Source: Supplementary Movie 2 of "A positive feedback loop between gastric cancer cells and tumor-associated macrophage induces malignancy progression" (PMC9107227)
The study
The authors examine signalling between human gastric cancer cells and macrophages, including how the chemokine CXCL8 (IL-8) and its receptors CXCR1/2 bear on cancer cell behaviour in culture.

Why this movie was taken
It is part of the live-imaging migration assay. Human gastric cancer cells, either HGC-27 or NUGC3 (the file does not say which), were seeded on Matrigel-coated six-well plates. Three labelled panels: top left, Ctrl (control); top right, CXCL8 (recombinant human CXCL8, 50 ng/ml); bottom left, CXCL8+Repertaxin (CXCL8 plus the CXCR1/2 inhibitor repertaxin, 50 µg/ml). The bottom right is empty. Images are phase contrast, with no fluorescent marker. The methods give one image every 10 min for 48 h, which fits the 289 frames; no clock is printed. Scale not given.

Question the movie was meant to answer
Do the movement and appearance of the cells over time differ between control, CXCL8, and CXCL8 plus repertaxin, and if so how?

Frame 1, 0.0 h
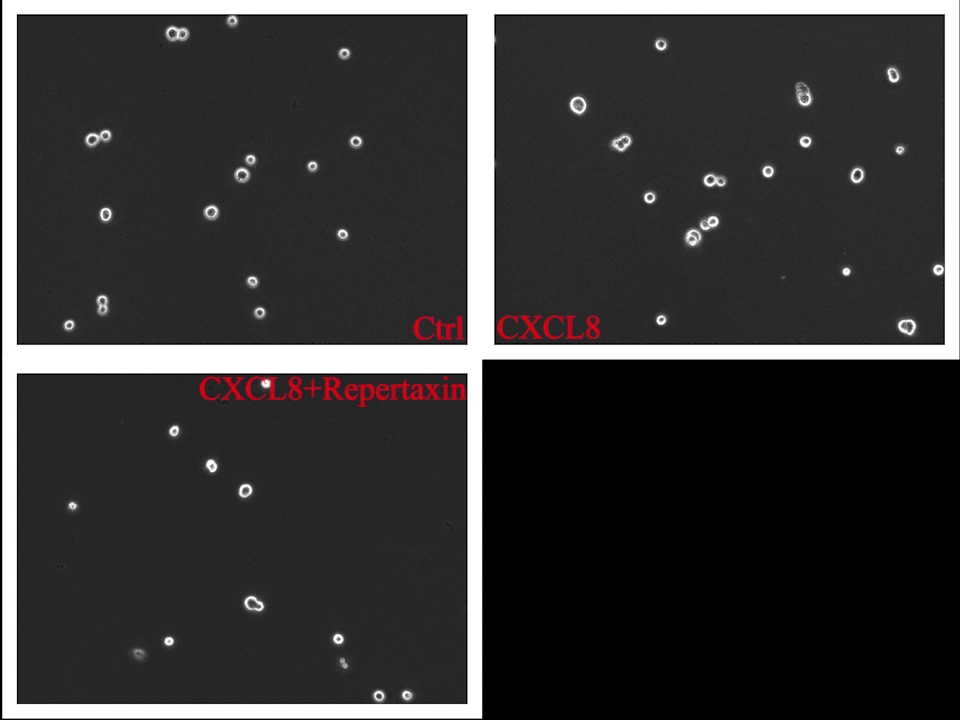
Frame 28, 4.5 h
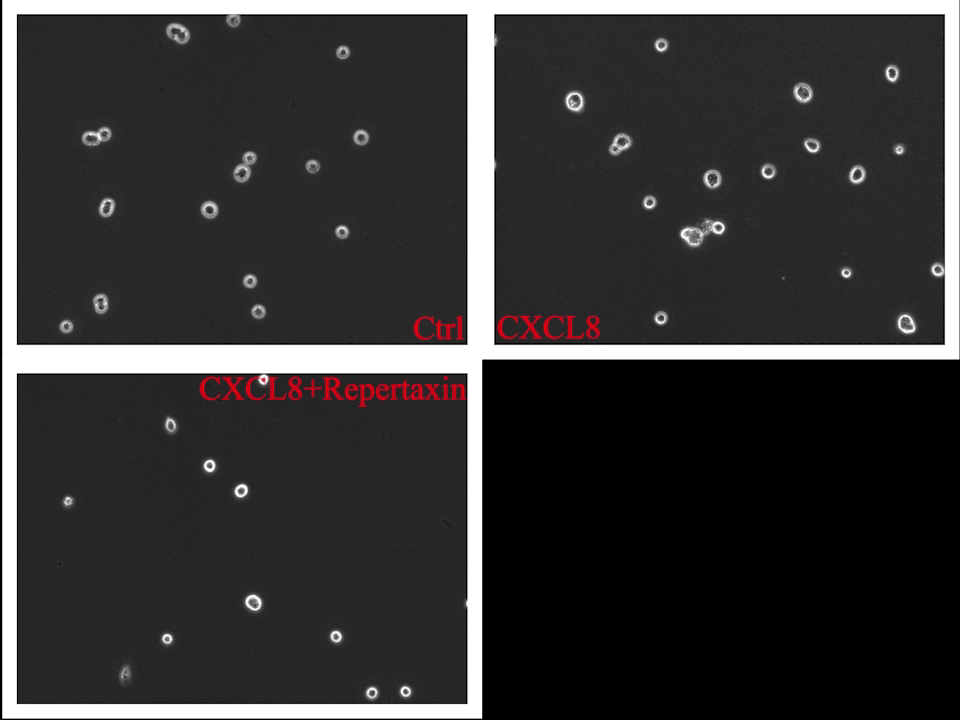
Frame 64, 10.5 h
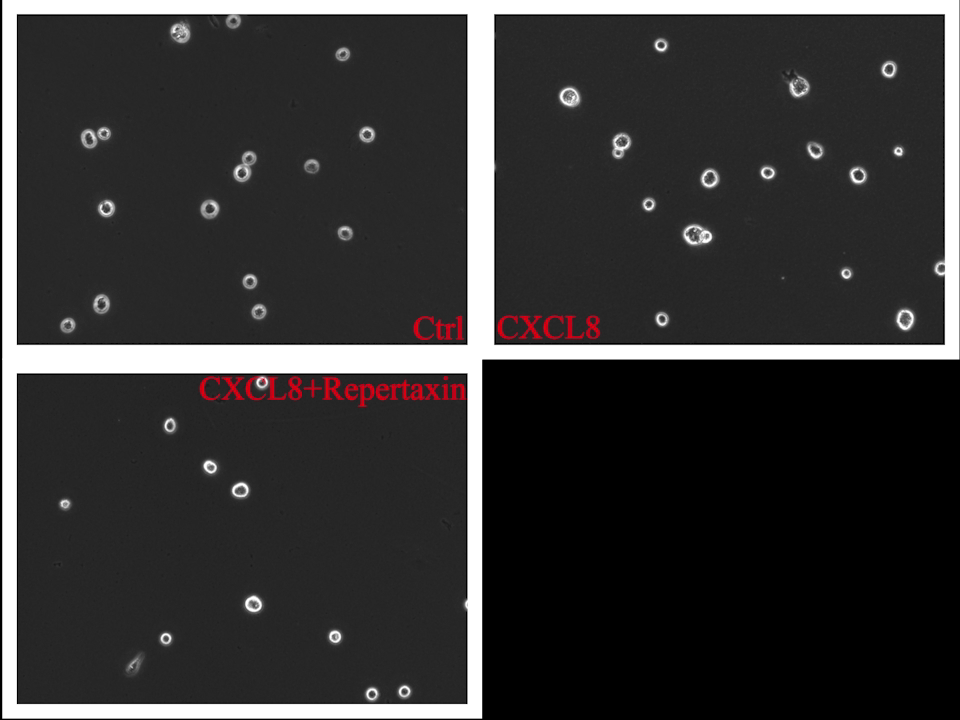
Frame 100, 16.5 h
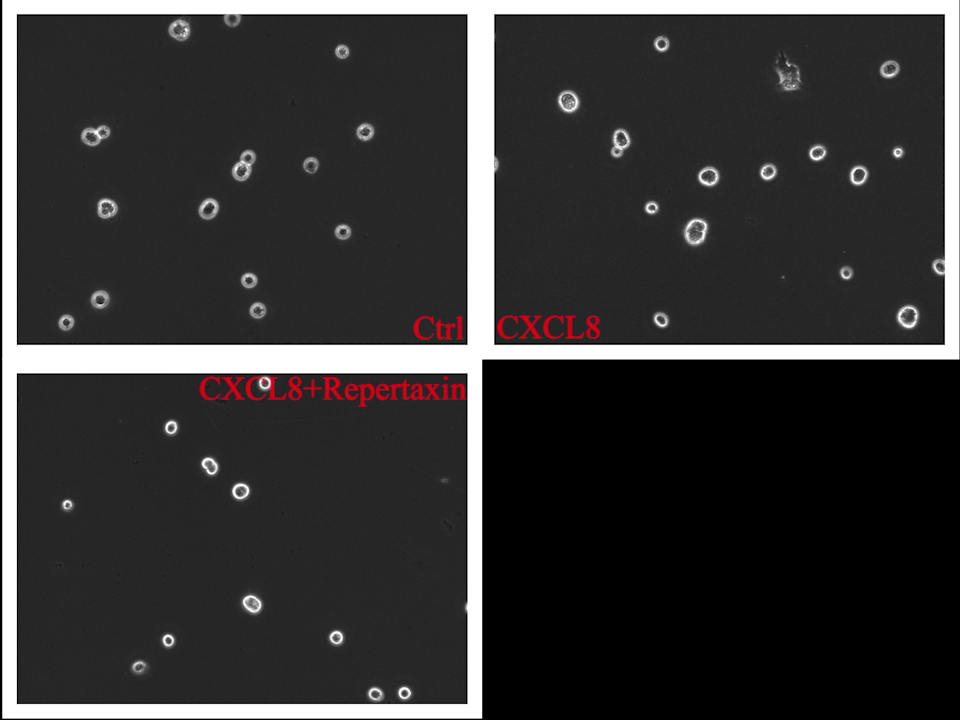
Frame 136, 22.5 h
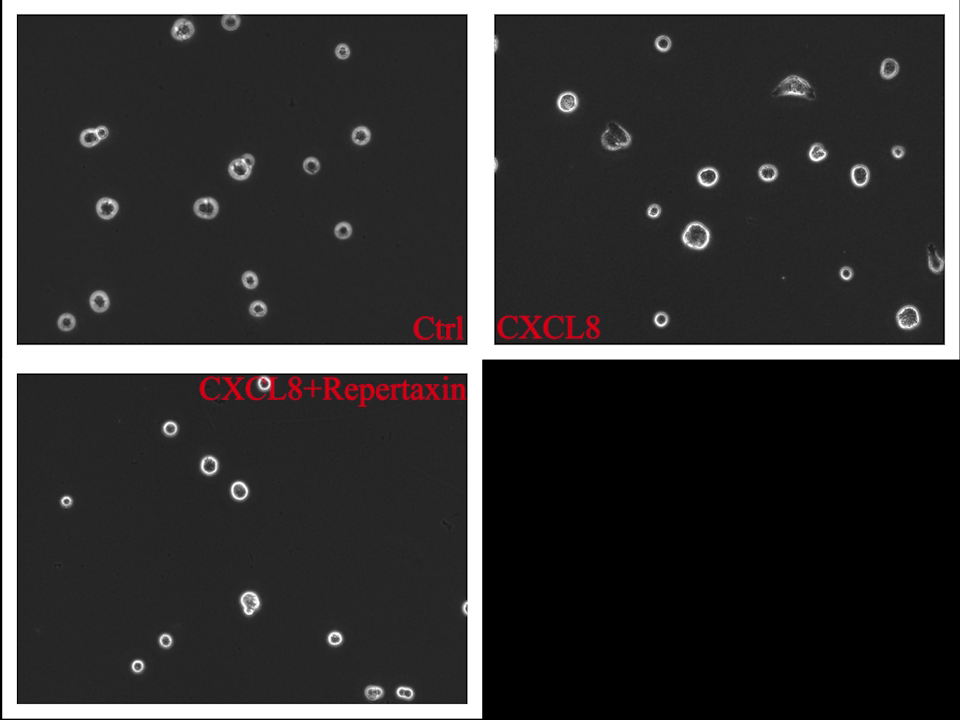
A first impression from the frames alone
Small cell appears to sink into its larger neighbour, as in cell-in-cell invasion. Seen: the small cell touches the large body at 9.5 h, overlaps its rim at 10.5-10.8 h, sits as a bright ring within the large outline at 12.3 h, and by 13.7 h leaves one larger, nearly circular outline. Known: in other epithelial cancer cells, weak matrix adhesion favours entosis, in which a stiffer cell invades a softer partner through cadherin contacts and actomyosin. Inference: this single-sided, unequal sequence suits internalisation at least as well as the symmetric compaction proposed in the notes. Climbing on top would look similar in phase contrast.

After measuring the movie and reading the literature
Small cancer cell merges into a larger clump
A small round gastric cancer cell joins a larger clump over about four hours and its outline vanishes; similar merging occurred in control and treated wells, and loosely attached cells packing together explains it better than one cell crawling inside another, though these images cannot prove it.

The tests that would decide this (z-stack, membrane colours, nuclear label) cannot be run on a single-plane phase movie. What follows is an inference about a real event.

The described sequence is there. A small round cell, separate at frame 44, touches the larger body at 56-58, lies as a ring within the combined outline at 72-77 and cannot be distinguished by 80-83. The approach is steady, with no repeated or spliced frames.

Entry of one cell into another is not supported. The "larger neighbour" is already composite: at frames 1-4 it shows a ring within an outline, and that small cell stands out at the side at 5-8 before merging again. The same appearance was therefore reversible in the same body. After the second merger no vacuole persists and a cleft divides the body at 98-101. In A431 and MCF7 entosis the inner cell remains visible through stages lasting hours (PMC5624876). On spreading, the cluster shows several internal boundaries.

Merging is not special to this spot. I followed 9 clusters to a single outline across three NUGC3 movies: 4 control, 2 CXCL8, 2 CXCL8 with CXCR1/2 knockdown, 1 CXCL8 with fludarabine. They were chosen because they merged, so this is not a rate and says nothing on whether CXCL8 changes it. The ring was seen in 2 of 9, sparsely sampled.

Some results go against compaction. Clear re-separation occurred in only 1 of 9 (the focal cluster, frames 5-8). A neighbouring pair that ends side by side never fully merged while round. Two merged pairs spread as what looks like one body, leaving fusion or engulfment open there. A small round body appears at the focal cluster's edge at frame 206 and is taken back by about 230; it could be a released inner cell, a rounded member of the cluster or an arrival. A file 9 control triplet shows a small round compartment at frame 289. Areas (437 and 216 px before, minimum 548 after, about 533 expected) fit every model.

I therefore put compaction with over-riding at about 75%, entosis 12%, fusion 8%. Adhesion as the cause is untested.

Figs 3 and 4, Supplementary Fig. 2 and the searched text report migration, invasion and growth only. Coalescence of single tumour cells in Matrigel is published for melanoma (PMC5338862); only the cell line and the on-top geometry differ. This is an ordinary event, scored low.

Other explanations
Entosis or other internalisation, about 12%. For: unequal sizes, low spreading, ring within outline, a small round body appearing at frame 206, a small round compartment inside the file 9 Ctrl triplet at frame 289. Against: the earlier ring came out within an hour; no persistent vacuole, whereas in A431/MCF7 the stages last about 1, 7, 3, 3 and >24 h (PMC5624876). Re-emergence alone is not decisive, since the inner cell exited in 4 of 13 traced cases in that paper.
Cell-cell fusion, about 8%. For: 2 merged pairs (main Ctrl, fludarabine) spread as apparently one body. Against for the focal cluster: cleft and later boundaries. No nuclei are labelled.
Other, about 5%: clearance of a dying cell. A granular body beside the small cell is gone by frame 44, but the merging cell keeps a smooth bright rim until contact.
Focus or compression artefact as the whole event: excluded by the steady approach and stable neighbour.

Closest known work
PMC5338862 (opened, passages), nearest: single melanoma cells and small aggregates coalesce from the start in 3D Matrigel. Same: single cell-single cell and single cell-aggregate merging with Matrigel. Differs: melanoma, embedded, 3D reconstruction. Left as new: only that it is seen in NUGC3 gastric cells on top of Matrigel.
PMC5624876 (opened, passages): entosis stages in A431/MCF7. Same: ring-in-cell look in phase contrast. Differs: visible vacuole, crescent nucleus, inner cell lasting hours, electron microscopy proof.
Abstract only: PMC4366230 (breast aggregates coalesce); PMC4648412 (cadherin/alpha-catenin need for homotypic cell-in-cell); PMC4091095 (LPAR2 signalling in entosis).
Searches for NUGC3, gastric and CXCL8 cell-in-cell returned no matching report.

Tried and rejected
Area/volume test: two spheres pooling volume predict about 533 px, minimum measured 548; fits compaction, fusion and engulfment alike, so not discriminating. Interior contrast: falls as the ring goes, but rises again to 40 by frame 108, so it does not mark a lasting state. Cell counting on spreading: boundaries seen, but rounding bodies that look like divisions (213-214, 263-267) and the body at 206 prevent tracing. Using re-separation as proof of compaction: dropped, only 1 of 9. The pair at (620,145) as a full counter-example: downgraded, never one round outline. CXCL8 dependence: not measured, no claim.

